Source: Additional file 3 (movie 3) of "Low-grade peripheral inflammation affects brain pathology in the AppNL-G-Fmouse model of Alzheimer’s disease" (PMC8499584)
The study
The authors use LPS injections in App NL-G-F knock-in mice, a model of Alzheimer's disease, to ask whether low-grade inflammation outside the brain has any bearing on brain pathology. They use cell cultures to test the part played by single factors such as the cytokine IL-1β.

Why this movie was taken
It is one of three live-imaging movies of primary mouse cortical neurons (from E16-E18 embryos; genotype not stated). Here the culture was treated with IL-1β for 5 h, then fluorescently labelled amyloid-β (Aβ1-42 HF488 oligomers) was added and the cells were followed for 24 h. The companion movies show PBS alone, and PBS followed by Aβ. Grey is the transmitted-light image of the cells; green is the labelled Aβ. Single panel, label "IL-1beta/Abeta" at top left. The printed clock runs from 0 to 1440 min over 97 frames, so about 15 min per frame. Scale bar 20 µm.

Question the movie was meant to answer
After IL-1β treatment and addition of Aβ, what happens, if anything, to the shape of the neurons and to where the labelled Aβ is found over 24 h?

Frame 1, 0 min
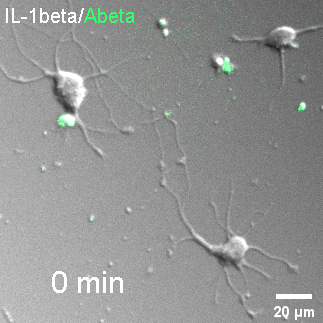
Three cortical neurons, sparsely plated, are probably still building their arbors. Each soma supports several thin neurites, which depend on microtubules, transport and a dynamic actin tip to extend, and some end in small swellings that are probably growth cones. Fine processes cross between the large neuron and its multipolar neighbour, so the cells may be in contact, although synapses can't be judged here.

The experiment asks whether an inflammatory signal changes how neurons handle Aβ. In other work, IL-1β acts through IL-1R1 and MyD88 on MAP kinases and NF-κB, but neurons also carry their own form of the receptor's accessory protein, which engages p38 and Src without canonical NF-κB signalling (PMC3573345). Aβ oligomers can bind neuronal membranes, be endocytosed and collect in lysosomes (PMC7658065), and can also damage neurites and synapses.

After 5 h of IL-1β, the neurons still look intact: their somata are not shrunken or blebbing, and their neurites are largely continuous. Without an earlier frame, a subtle IL-1β effect cannot be excluded. The labelled Aβ is mostly outside the cells, in clumps on small bright bodies that are probably debris or dead-cell remnants. One clump abuts the large soma, and smaller deposits touch a neurite crossing and the edge of the third neuron. Their somata show no clear internal Aβ, so uptake has yet to become visible.

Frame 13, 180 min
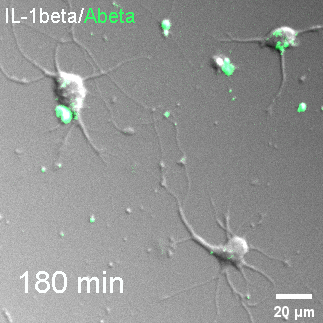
The neurons have begun to accumulate Aβ at their cell bodies while still remodelling their arbors. The third neuron leads: small puncta appear on its soma by about 75 min, then multiply and gather near the base of its descending neurite. At 135 min a few puncta also line the neurite's upper shaft, and they are gone by 150, so some Aβ may move along the neurite and back. The large neuron follows from about 105 to 120 min, with puncta beside the Aβ-laden body, now pressed against its soma, and later higher on the soma. The multipolar neuron has only a few. This delayed, clustered pattern fits Aβ binding to membrane, then endocytosis and sorting toward lysosomes around the nucleus; in hippocampal neurons, labelled Aβ42 oligomers form puncta within an hour by dynamin-dependent uptake and reach lysosomes (PMC7658065). These images cannot separate internal from surface Aβ.

The third neuron's descending neurite has lengthened by more than 10 µm, and the large and multipolar neurons have sent out new thin processes, while one side branch of the large neuron withdrew early. Such turnover, probably driven by actin and microtubules, argues against early degeneration. In the companion culture without IL-1β, puncta also appear on neurons within about 1.5 to 3 h, so this onset does not need IL-1β.

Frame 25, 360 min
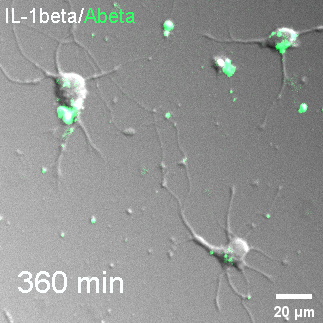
All three neurons are adding Aβ at their somata, probably through continued binding and endocytosis followed by sorting toward lysosomes. The third neuron's puncta have coalesced into a dense mass at the base of its descending neurite. The large neuron's deposits spread over its soma and join the edge of the pressed-on clump, a possible local source. The multipolar neuron lags, gathering a distinct cluster from about 225 to 270 min.

Neurites also collect Aβ from the substrate. A new thin lower process of the large neuron grows until its tip reaches an Aβ-bearing particle that had lain still on the dish since the start. Between 255 and 270 min the particle jumps roughly 9 µm toward the soma, then stays nearly in place while the process grows on past it. The growth cone has probably gripped the particle and hauled it back, through adhesion to retrograde actin flow or a brief retraction; transport inside the process is less likely for an object that began outside. More puncta line the base of this process by 315 min.

Remodelling continues: the multipolar neuron loses a long lower process but builds a sturdier upper one, and the third neuron's side neurite lengthens. No soma shrinks or blebs, so Aβ loading has not yet brought overt degeneration.

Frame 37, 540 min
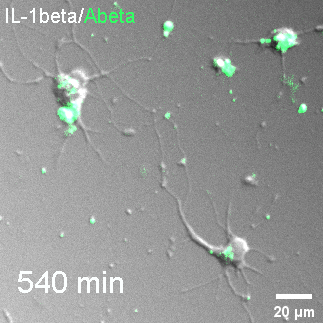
The third neuron, the most heavily Aβ-loaded, has begun to degenerate. Aβ lines its descending neurite as a row of puncta at 390 min, but most have left the shaft by 405 to 420 min, perhaps by retrograde transport, while the soma fills. The neurite stays continuous to 495 min, then breaks by 510, leaving a proximal stump ending near diffuse Aβ, and distal beads and a fragment. In the same 15 min the side neurite loses its far end, and from then to 525 the soma contracts into a compact Aβ-packed mass, leaving two deposits behind at the base of the side neurite. Neurites and soma thus fail almost together after hours of slow loading, which suggests abrupt cytoskeletal breakdown; in other systems, calcium entry and calpain, or SARM1, drive this.

The large neuron's soma also changes: it becomes irregular from about 450 min and carries a rounded bulge by 480, possibly early blebbing, as its Aβ spreads and its thin lower process fades. The captured Aβ particle merges with the deposit at that process's base by about 420 min, and this deposit draws up against the soma clump by 525. The multipolar neuron, with one compact Aβ cluster, keeps a smooth soma and still extends new processes. Damage thus tracks Aβ load across three cells, but IL-1β's contribution, culture stress and phototoxicity cannot be separated here.

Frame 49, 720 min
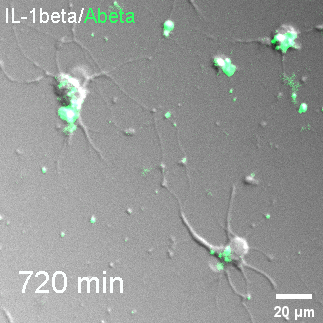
The three neurons keep diverging. The multipolar neuron, with the least Aβ, still grows: its upper process and one lower-right process each lengthen by roughly 10 µm while a fine lower-left process disappears, so cytoskeletal assembly and transport still work. An Aβ-laden body, probably debris, appears beneath it by 570 min and touches the soma by 600. The body then looks paler, with diffuse Aβ, and stays there as more puncta gather at the base of the main neurite. Some Aβ may have transferred, but the body's changing focus could explain the dimming.

The large neuron declines further. Its soma bulge turns pale and indistinct, as a swollen bleb losing contents might, while Aβ spreads along the soma toward the attached clump and fine branches fade. Several main neurites remain continuous, so soma damage appears to precede wholesale arbor loss.

The third neuron stays compact around its Aβ and regrows nothing from its broken descending neurite, suggesting lasting damage.

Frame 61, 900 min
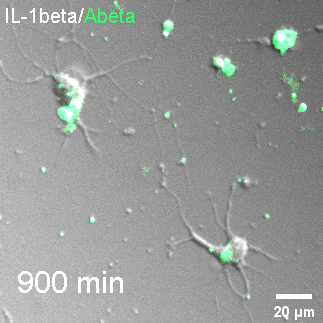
The multipolar neuron now gathers Aβ in earnest while still building its arbor. Scattered puncta spread along its lower soma by 750 to 780 min, then condense into one dense mass at the base of the main neurite, and smaller puncta appear across the soma from about 840 min. Vesicle fusion and dynein-driven sorting toward perinuclear lysosomes would produce this, though surface clustering could look similar. The Aβ-laden body beneath fades as the mass grows, which makes transfer more plausible. The main neurite sprouts a side branch by 795 min that then thickens, and another process rises beside the upper one by 855 min, while the lower-right process thins. Substantial Aβ is therefore compatible with growth so far.

The large neuron also keeps remodelling: the side branch at the base of its main lower process, which has come and gone since the start, strengthens again by 810 min while the main branch draws back, so its decline is not uniform.

The third neuron disintegrates in steps. The shaft of its stump parts from the soma between about 780 and 855 min, and a pale rounded bleb appears beside the soma by 810. Then Aβ abruptly covers the whole soma, now rounded, between 870 and 885 min and stays there. Blebbing before coverage suggests terminal collapse in which a failing membrane lets Aβ bind widely, although no dye reports membrane integrity.

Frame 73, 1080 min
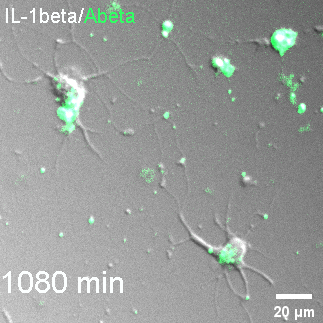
The multipolar neuron is still taking on Aβ while reallocating its arbor. Puncta that were concentrated at the base of the main neurite at 900 min now cover much of the lower soma as a granular field. Continued endocytosis into a growing lysosomal population would explain this, but so would surface binding. Its upper process separates from the Aβ particle at its tip by about 960 min, then thins and shortens, while a lower-right process thickens from about 1020 min and extends to roughly 20 µm by 1080. The slender process that rose beside the upper one withdraws by about 1035 min, then re-emerges as a short, sturdy one by 1080, as the distal main neurite thins. Retraction in some processes and growth in others suggests tubulin, actin and membrane are being redistributed rather than lost throughout the arbor.

The large neuron's soma deposits merge further with the attached clump. Its main lower process persists, although the side branch weakens and recovers, so this neurite still turns over its cytoskeleton. The third neuron stays rounded, Aβ-covered and without regrowth, strengthening the case for terminal collapse. Diffuse Aβ patches outside the somata also enlarge, probably by aggregation or deposition on the substrate, so not all of the signal increase reflects uptake.

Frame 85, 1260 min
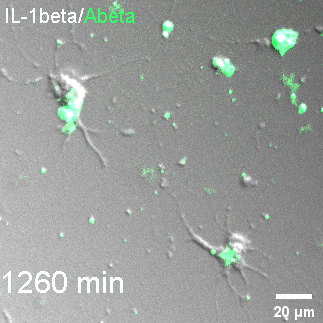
The multipolar neuron, the last to load Aβ, now appears to degenerate. Its Aβ packs into a denser mass on the lower soma through 1140 min while parts of the cell still grow: the short upper process lengthens and the lower-right one gains about 5 to 7 µm. The side branch of its main neurite shortens from about 1110 min and is nearly gone by 1155, an early loss that could be ordinary turnover. By 1170 min the smooth, round soma has collapsed into bright lobes and the lower-right process has shortened, and Aβ draws into an angular clump by 1185. The other neurites then thin, although the main shaft stays continuous. Soma failure thus precedes most arbor loss, perhaps through lysosomal damage, calcium overload or apoptosis, none of which is reported here. The earlier growth was only a temporary reprieve.

The large neuron's upper and lateral neurites fade and break into segments, and the fine processes between the two cells largely vanish. A swelling on its upper neurite starts to collect Aβ from about 1200 min, as a dystrophic or detached piece of neurite might, yet its main lower process lengthens by about 5 µm. The third neuron is unchanged. Aβ accumulation again precedes collapse, but this culture alone cannot establish cause or IL-1β's role.

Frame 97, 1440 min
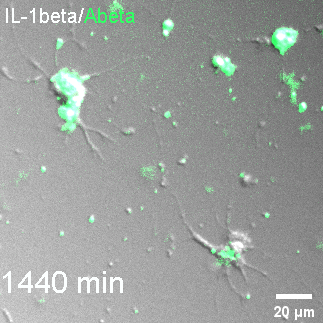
The large neuron now appears to approach the same endpoint as the third. Its soma loads Aβ little further through 1350 min, then Aβ abruptly spreads over the damaged upper soma by 1365, covers it and the base of the upper-right neurite by 1380, and stays there. The swelling on its upper neurite also keeps filling. Endocytosis would probably add signal more gradually, so membrane rupture, letting Aβ bind newly exposed lipids and cell contents, is a better guess; no viability dye confirms it. Until then the side branch of its lower process lengthened by roughly 10 µm. At 1365 the main branch draws back by about 9 µm, then recovers some of that length by 1440 while the side branch stops advancing. The neurite therefore still moves after the soma is covered, so the whole cell need not have failed at once.

The multipolar neuron keeps its collapsed soma and thin neurites without regrowth. At 1440 min diffuse Aβ appears beside its clump together with a pale outline where the debris body lay earlier, so that body returning to view is likelier than leakage.

All three neurons thus end damaged and Aβ-laden, at different times. In the companion culture given Aβ without IL-1β, neurons also load slowly and two cells become wholly covered, by about 630 and 990 min, so IL-1β is not required for this endpoint.

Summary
Cultured cortical neurons continually rebuild their neurites, using cytoskeleton and membrane, while collecting Aβ from their surroundings, probably by surface binding, endocytosis and sorting to lysosomes. At 0 min, three IL-1β-treated neurons are intact and most Aβ lies on debris. Puncta appear on the third neuron by about 75 min and on the large neuron by 105 to 120, and the multipolar neuron gathers a cluster by 225 to 270. Arbors still grow and retract during loading, and one growing process captures an Aβ-bearing particle from the substrate and hauls it about 9 µm toward the soma.

Damage then comes cell by cell. The third neuron's descending neurite breaks between 495 and 510 min as its soma contracts; it later blebs, and Aβ abruptly covers its soma by 885. The large neuron's soma turns irregular from 450 min, its arbor thins, and Aβ spreads over its upper soma at 1365. The multipolar neuron builds processes past 1080 min, then its soma collapses by 1170. By 1440 min all three are damaged and Aβ-laden. Lysosomal failure, calcium overload or membrane rupture could link load to collapse, but none is measured here.

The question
The movie answers the descriptive question clearly for three neurons. Labelled Aβ moves from mainly debris-associated (0 min) to puncta and clusters at somata and neurite bases (360 and 720 min), then covers two somata (from 885 and 1365 min) and forms a compact clump on the multipolar one. Shape changes from smooth somata with continuous arbors to collapsed or irregular somata with thinned or broken neurites. Aβ also builds up in patches outside cells. It is only partly clear where Aβ is, because internal and surface signal look alike.

The companion movies narrow the cause. With PBS alone, neurons keep their arbors and extend neurites for 24 h, although one soma becomes irregular, so time in culture does not by itself bring this collapse; its light exposure may differ. With PBS then Aβ, neurons load puncta over a similar period, two cells become wholly covered by about 630 and 990 min, and others keep puncta. Aβ, or something delivered with it, is therefore the likelier driver, and IL-1β is not required. Whether IL-1β makes damage faster or more common cannot be told from one field each, with few cells and unknown display matching.

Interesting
1. Aβ accumulates in two modes: slow punctate loading, then whole-soma coverage within one or two frames in two neurons. Damage comes first: the third neuron contracts about 6 h before coverage, and the large soma is irregular for about 15 h. Debris carries bright Aβ from the first frame, and the same coverage occurs without IL-1β. Part of the final signal may therefore be Aβ binding to ruptured, dying cells, a result of death. I am fairly sure of the pattern, less of the cause. A viability dye, a pH-sensitive Aβ label and surface quenching would test it.

2. The large neuron's lower process keeps remodelling long after the soma deforms. Its side branch appears and fades repeatedly from the first frames, then grows until about 1350 min; the main branch draws back about 9 µm as the soma is covered and partly regrows by 1440. Neurites may keep local cytoskeletal assembly and energy supply while the soma fails. Continued movement is clear; local autonomy is a guess. Imaging ATP, calcium and microtubule tips in soma and neurite would test it.

3. Diffuse Aβ patches appear on cell-free substrate, and one lies beside the third neuron's neurite by 360 min, before the break. They could be local aggregation, or deposition on material neurites leave behind. They also form without IL-1β. I am confident they enlarge, unsure why. Cell-free coated dishes, membrane labelling and an aggregation dye would separate these.

